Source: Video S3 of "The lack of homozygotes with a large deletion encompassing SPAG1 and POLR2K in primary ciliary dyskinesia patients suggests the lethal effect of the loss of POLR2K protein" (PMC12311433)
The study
The authors study a large human deletion, found in patients with primary ciliary dyskinesia, that removes parts of two neighbouring genes, SPAG1 (needed to assemble the dynein arms of motile cilia) and POLR2K (a small subunit shared by RNA polymerases I, II and III). To separate the roles of the two genes, they knock down each one by RNA interference in the planarian flatworm Schmidtea mediterranea, and POLR2K also in human cells.

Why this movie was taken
Planarians move using motile cilia covering the ventral side of the body, so locomotion is a readout of cilia function. The worm shown was fed double-stranded RNA against Smed-polr2k; control worms in the study received dsRNA against eGFP. One dark worm is seen on a bright field, in a single panel. No fluorescent marker is described. The day after feeding, frame interval and scale are not given for this movie, and no clock or scale bar is printed in the frames shown. Many frames are repeats (about 59 distinct of 300).

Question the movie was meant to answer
How does a worm move after Smed-polr2k knockdown, and what does its body look like as it does so?

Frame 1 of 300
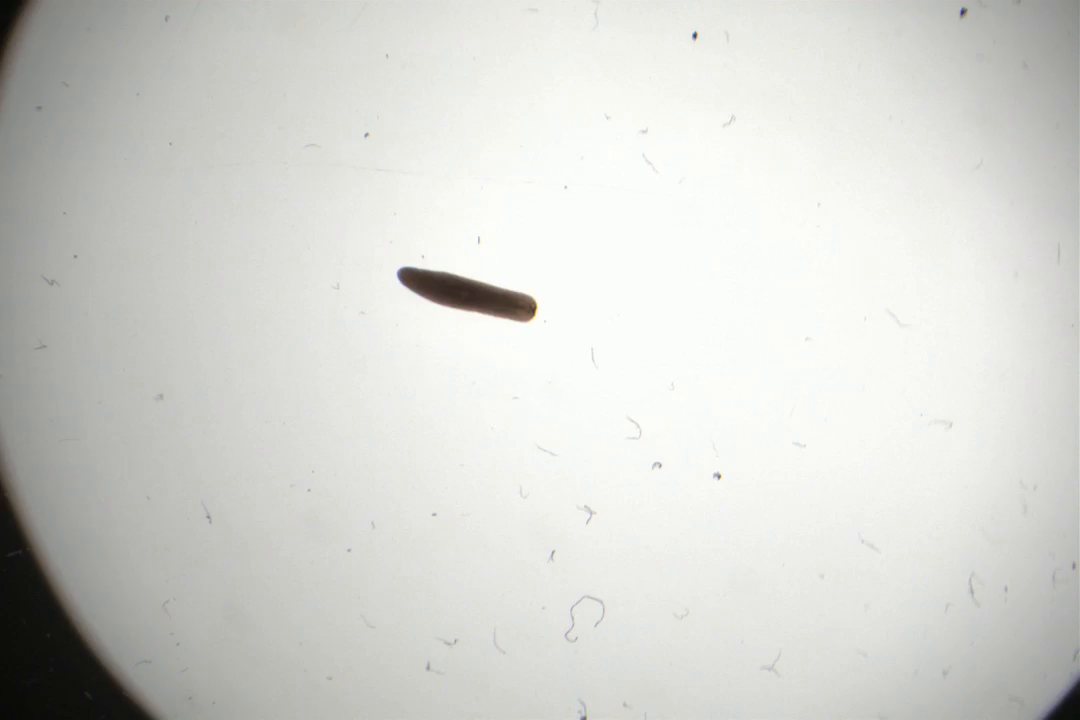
The planarian is a flat, unsegmented worm that normally glides: multiciliated cells of its ventral epidermis beat their cilia against a layer of secreted mucus, and dynein arms, preassembled in the cytoplasm with help from SPAG1, power each stroke. Body-wall muscle steers, and in other planarian studies it takes over with slow, inching contractions when cilia fail. Neoblasts, the dividing stem cells, continually replace the epidermis and other tissues.

POLR2K acts further upstream, as a subunit shared by RNA polymerases I, II and III. Its loss could therefore impair rRNA, mRNA and tRNA synthesis together, so tissue upkeep might suffer as well as cilia. The movie tests whether this knockdown worm still glides, and whether its body stays intact.

At the start the worm lies extended and nearly straight, with smooth flanks and no obvious constriction or curling, so there is no sign of a strong muscle contraction. One end tapers, while the other is blunt, with a paler tip and a small dark mark. If the blunt end is the head, it lacks the usual triangular outline, which might reflect tissue regression, but a retracted or tilted head could look similar. The direction of travel should help identify it. Ciliary function cannot be judged from one still frame.

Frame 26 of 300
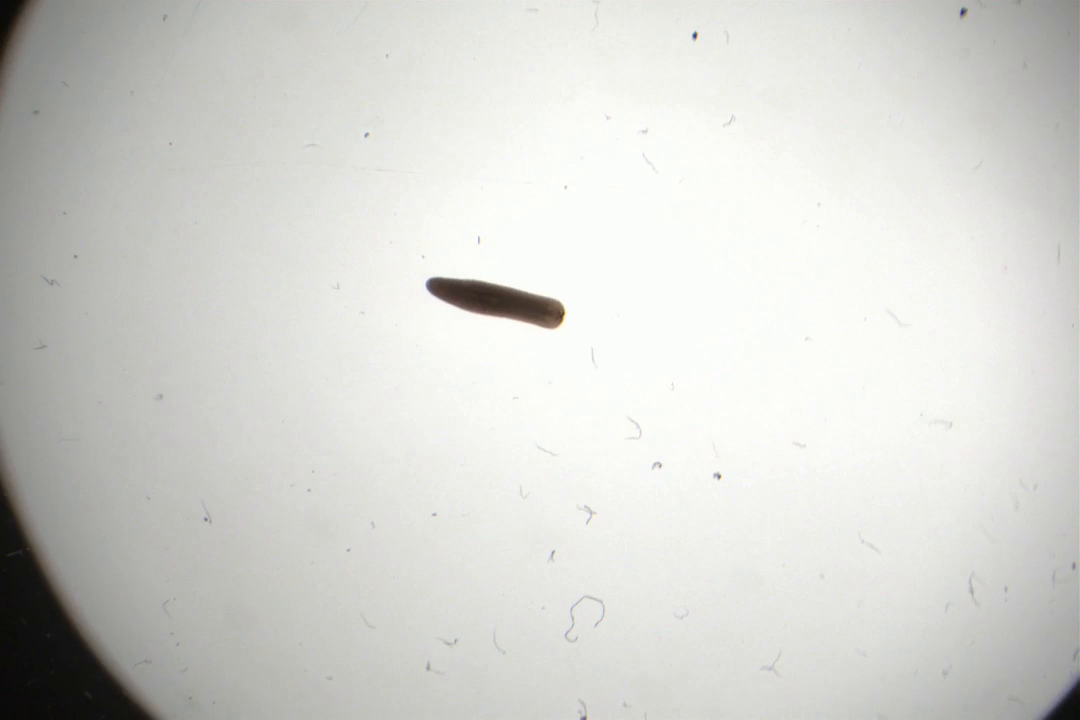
The worm is travelling blunt end first, probably by ciliary gliding. It advances about a fifth of its body length while its length and outline stay nearly constant, and its tail follows at the same pace as the front. Inching would alternately shorten and stretch the body, and no such cycle appears here. Ventral cilia therefore probably still supply thrust, which would mean enough working dynein arms remain after Smed-polr2k knockdown. Without a frame interval, a slower than normal glide cannot be excluded, and small muscle waves on the underside would be hidden.

Planarians normally travel head first, so the blunt end is most likely the head. It stays rounded, pale and without a triangular outline throughout the advance, which makes a momentary retraction less likely and favours loss of head tissue. In other planarian studies, head regression follows failure of neoblast-based renewal. Here that cause is a guess, and the dark mark at the tip could be remaining eye pigment or damaged tissue.

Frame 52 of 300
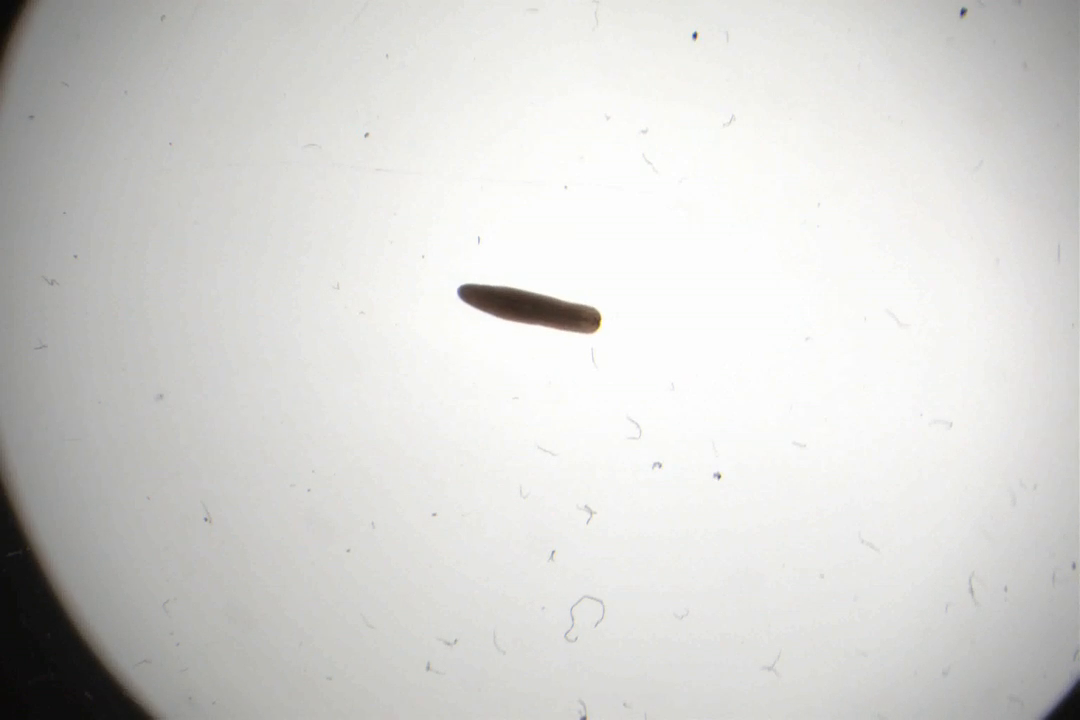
The worm keeps gliding head first at a nearly steady pace, covering about another quarter of its body length along the same straight path. The tail follows without pausing, as expected if cilia along the whole ventral surface push continuously, so enough dynein-driven beating apparently survives Smed-polr2k knockdown. The straight path also suggests that thrust is balanced between the two sides.

The body lengthens by only a few percent, the front gaining slightly on the tail, and it does not shorten again. Body-wall muscle is probably relaxing or extending the worm a little. This is not an inching cycle, though a very slow one would need longer to show.

The head stays blunt, but as its end becomes slightly slimmer the dark mark at the tip looks less prominent. A mark that changes with posture could be a notch or fold as well as pigment or damaged tissue. Head regression therefore remains possible, but my earlier preference for it over contraction or tilt was too strong.

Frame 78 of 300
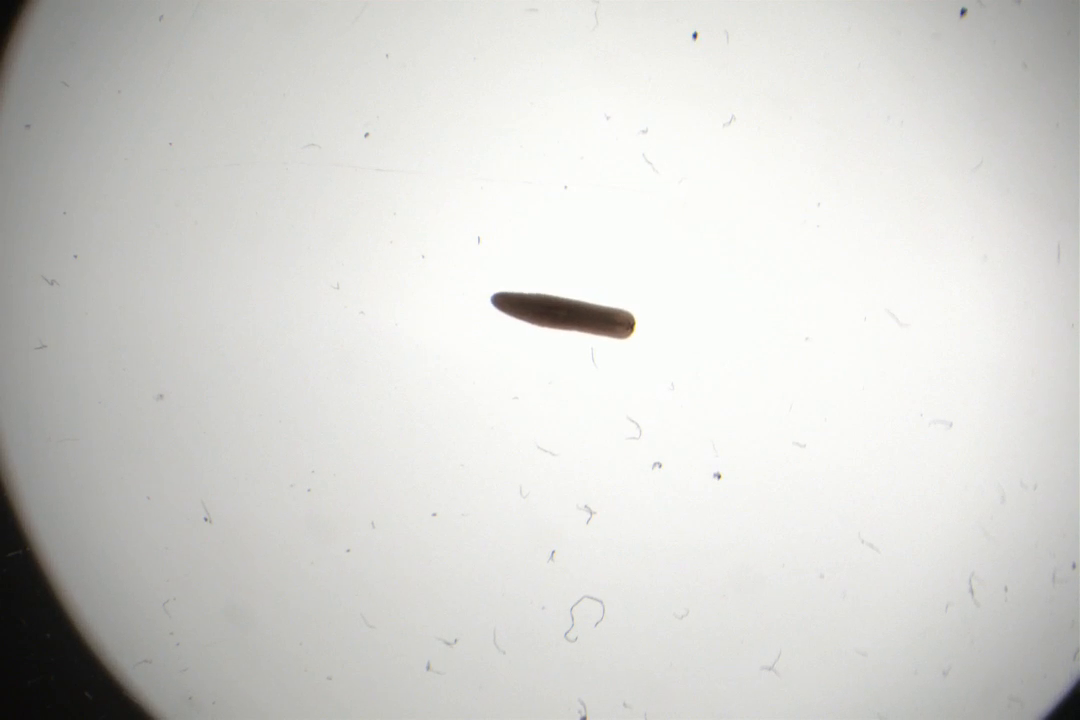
The worm is still gliding, and the longer record strengthens the case for cilia as the motor. Its head and tail advance together by another quarter of a body length, while its overall length stays essentially constant. The slight stretch of the previous interval neither continues nor reverses. Over roughly two-thirds of a body length travelled since the start, body-wall muscle has produced no visible shorten-and-stretch cycle, so inching is an increasingly poor explanation. The brief halts coincide with repeated frames, so they are no evidence of faltering cilia.

The body axis swings by only a few degrees as the tail follows the head onto a slightly new heading. This is probably gentle muscular steering, though a small left-right difference in ciliary thrust could do the same.

The head stays blunt and pale, and the dark mark travels with its tip, so the mark belongs to the worm. Its persistence fits a lesion, remaining pigment or a stable fold, but does not establish head regression.

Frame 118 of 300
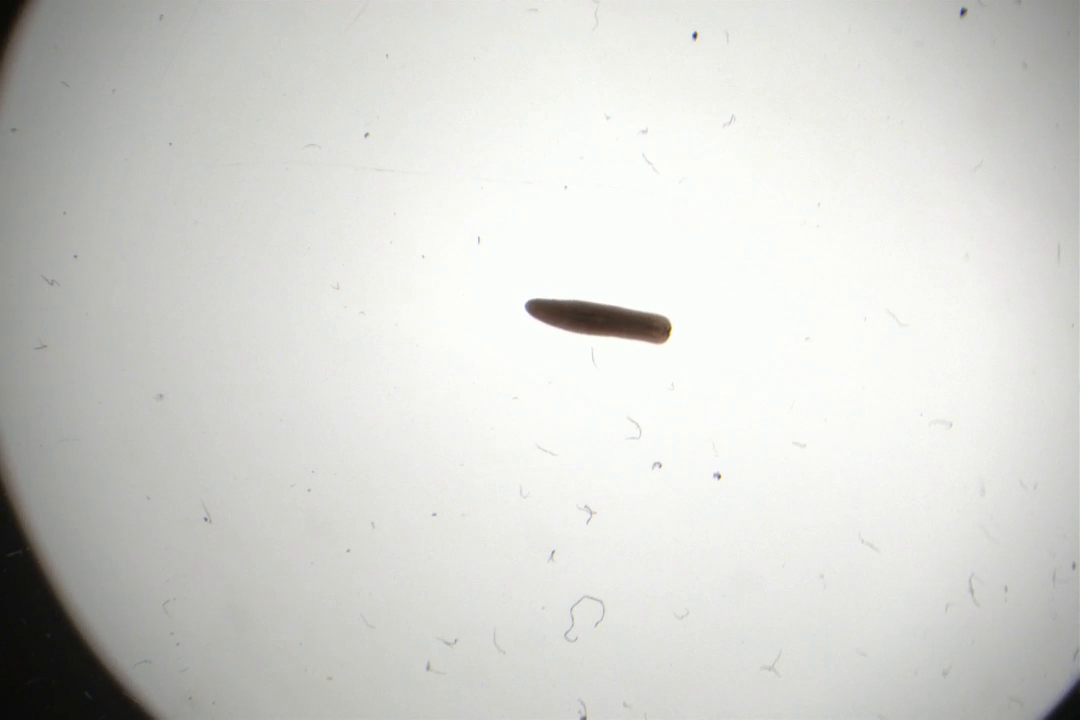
The worm keeps gliding on its ventral cilia, but more slowly. It again covers about a quarter of a body length, this time over 40 frames rather than 26, about a third less per frame than in the previous interval. Repeated frames alone do not explain this well: the paper's first companion movie, a smooth glider that is probably the eGFP control, repeats its frames in nearly the same pattern without such a drop. The cilia are therefore probably beating more slowly, or pushing less effectively, for now. In other planarians, serotonin has been reported to be required for ciliary locomotion (PMC4446096), so neural control is one possible cause. Weakened cilia after Smed-polr2k knockdown is another, but one drop in one worm cannot separate them.

Head and tail stay nearly in step and body length varies by only about two percent, so body-wall muscle has not taken over by inching even at this lower pace. The heading also holds, which suggests that left and right thrust remain balanced. The head is still blunt and pale with its dark tip, and no further tissue loss is visible.

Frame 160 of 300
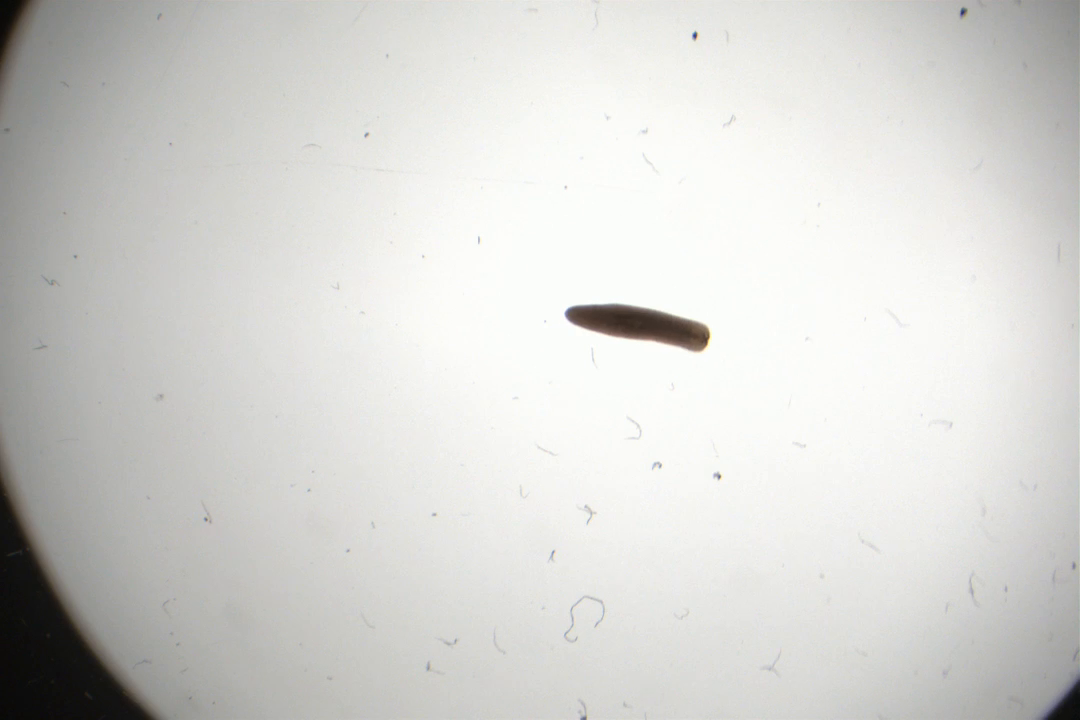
The worm begins to steer while its ventral cilia keep pushing at the lower pace. It covers just over a quarter of a body length in 42 frames, in small, fairly even advances, so ciliary thrust is steady but has not returned to the initial level. A sustained drop in beating, perhaps under neural control, would fit. Without a printed clock, and with only one worm, the slowing cannot be attributed to Smed-polr2k loss.

The front part turns about five degrees to one side. The rear does not follow yet: it is still swinging a few degrees the other way, onto the line the front held before, so a bend of about seven degrees opens along the body. Slight shortening of longitudinal muscle on the inner flank probably does this, steering the worm rather than propelling it. Length changes by only one or two percent, so there is still no inching. The worm thus appears to keep both ciliary thrust and muscular steering, while the blunt head and its dark tip look unchanged.

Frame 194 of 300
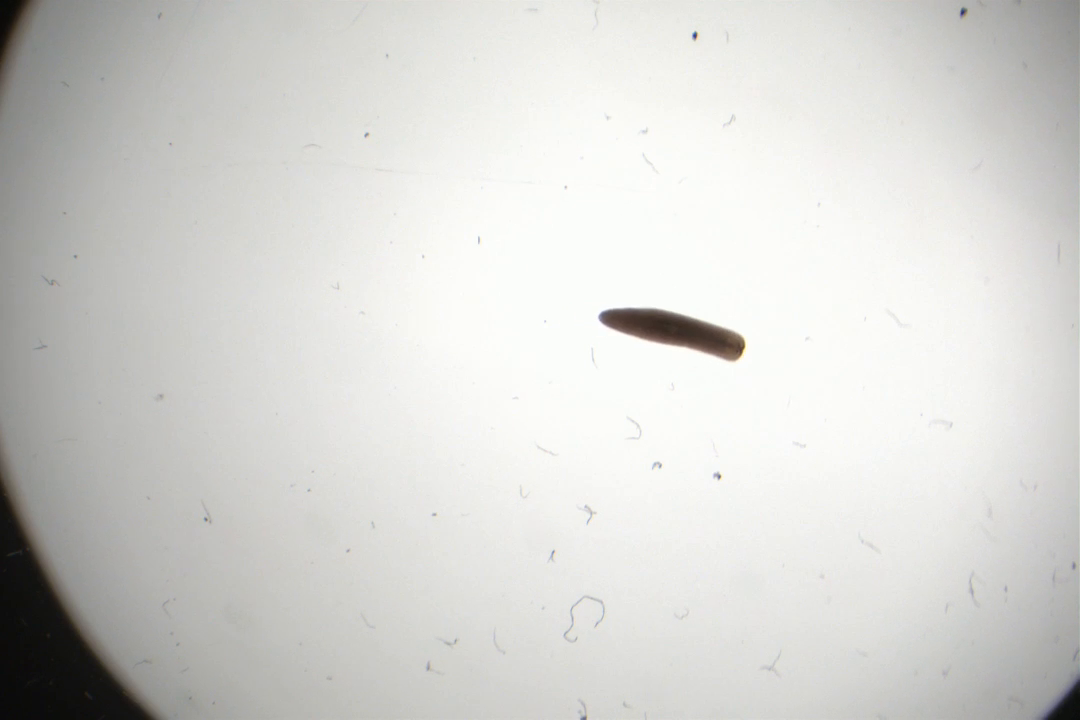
The worm holds its turn while its ventral cilia still propel it. It gains nearly a quarter of a body length in 34 frames, in even advances. This is slightly faster than in the previous interval but still about a fifth below the starting pace, so ciliary thrust has recovered only in part. The muscle bend does not slow the worm further, as expected if cilia along the whole underside keep pushing whatever the body's curvature.

The head turns about three degrees further to the same side as before. The rear has now started to swing the same way, by about two degrees, but still lags, leaving a bend of about eight degrees that longitudinal muscle on the inner flank probably maintains. Head and tail otherwise advance together, with at most a couple of percent elongation and no shortening cycle, so muscle steers rather than propels.

The head remains blunt and pale with its dark tip. If Smed-polr2k loss has damaged it, that damage has not visibly stopped gliding or turning.

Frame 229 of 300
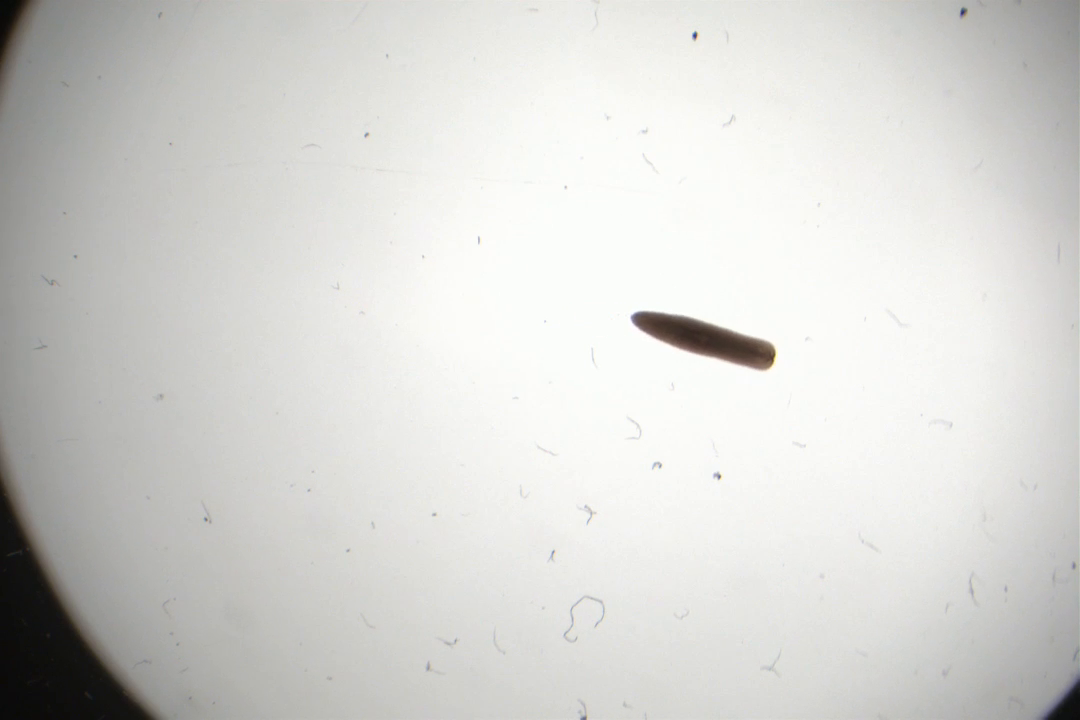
The worm completes its turn while its ventral cilia keep pushing it forward. It advances a little over a fifth of a body length, evenly once an initial run of probably repeated frames is past. The tail swings onto the line the head took earlier, so the shallow bend mostly straightens. The longitudinal muscle that held the inner flank shorter has probably relaxed, while continued thrust carries the rear along the new heading. Body length again changes by no more than about one percent, so this muscle activity is steering, not inching, and coordination between front and rear appears intact.

The head remains blunt and pale. Its dark mark sits near the middle of the front margin, whereas planarian eyes are normally paired and set back from the edge. This makes my earlier suggestion of eye pigment less likely than a notch, fold or lesion, though resolution is too low to decide. Head regression after Smed-polr2k knockdown therefore remains plausible but unproven.

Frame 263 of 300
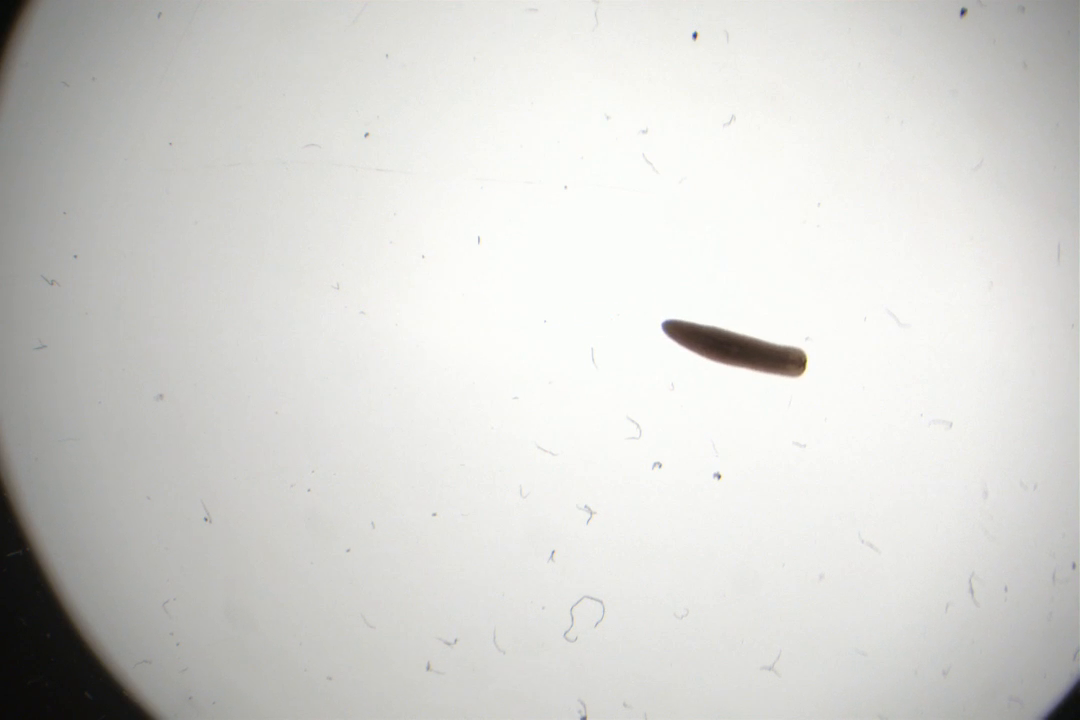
The worm steers back the other way while its ventral cilia keep it gliding. Its front swings about four degrees toward the side opposite to the previous turn, and the rear still drifts a little along the old heading, so a bend of about seven degrees opens with the curvature reversed. Longitudinal muscle on the opposite flank has probably taken over as the shortened side. The worm can therefore steer in both directions, which argues against a one-sided defect in muscle or ciliary thrust.

It advances about another fifth of a body length in even steps. Its head and tail stay in step and its length is constant within about one percent. It has now travelled nearly two body lengths without an inching cycle, so muscle is very unlikely to be the main motor.

Continued gliding does not mean the cilia are independent of POLR2K. Dynein arms assembled before the knockdown could keep working while new RNA synthesis falls, so tissue renewal might fail first. This is a guess, because neither neoblasts nor transcripts are visible here.

The head remains blunt, with a pale area just behind the dark tip. Pale tissue there need not be damage, since the head is also the palest part of the probable eGFP control in the companion movie.

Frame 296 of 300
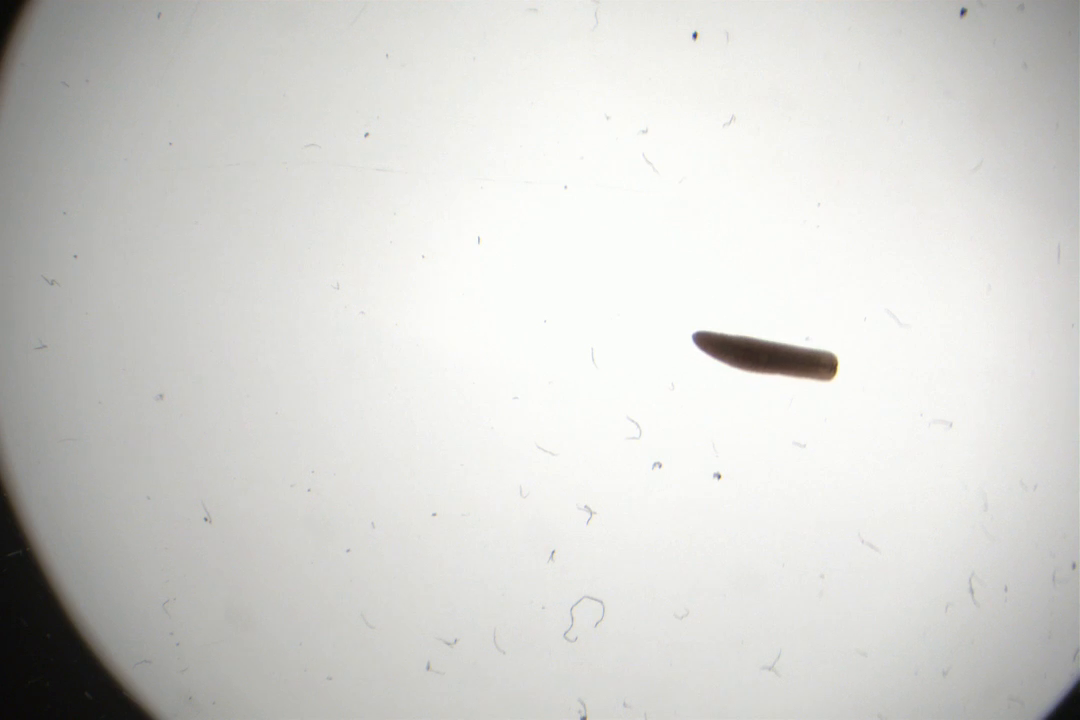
The worm is still gliding on its ventral cilia, having gained about another fifth of a body length in small, similar steps. The steering bend first deepens to about nine degrees as the front turns further, then eases to about seven as the rear swings toward the line set by the head. The turn is thus still in progress, with longitudinal muscle on the inner flank probably still holding the curve. Head and tail advance together and length stays within about one percent.

Over about two body lengths of travel, this Smed-polr2k knockdown worm has shown sustained gliding and turning to both sides, but no inching. The companion movies show how the alternatives look: one worm, probably the eGFP control, glides just as smoothly, whereas another, probably the SPAG1 knockdown, shortens by about a tenth of its length in every cycle as it moves. In other planarian studies too, loss of dynein-arm function gives whole-body contractions instead of gliding (PMC10002865), so a severe ciliary motor defect is unlikely here. Its present pace per frame is about a fifth below the probable control's in body lengths, so a milder change in beating remains possible, but one worm without a clock cannot show it.

The head stays blunt and pale with its dark tip, whereas the probable control's narrows to a point. Regression from failed tissue renewal fits, since broad polymerase impairment could harm neoblasts before existing cilia, but the movie shows neither the cause nor any progressive tissue loss.

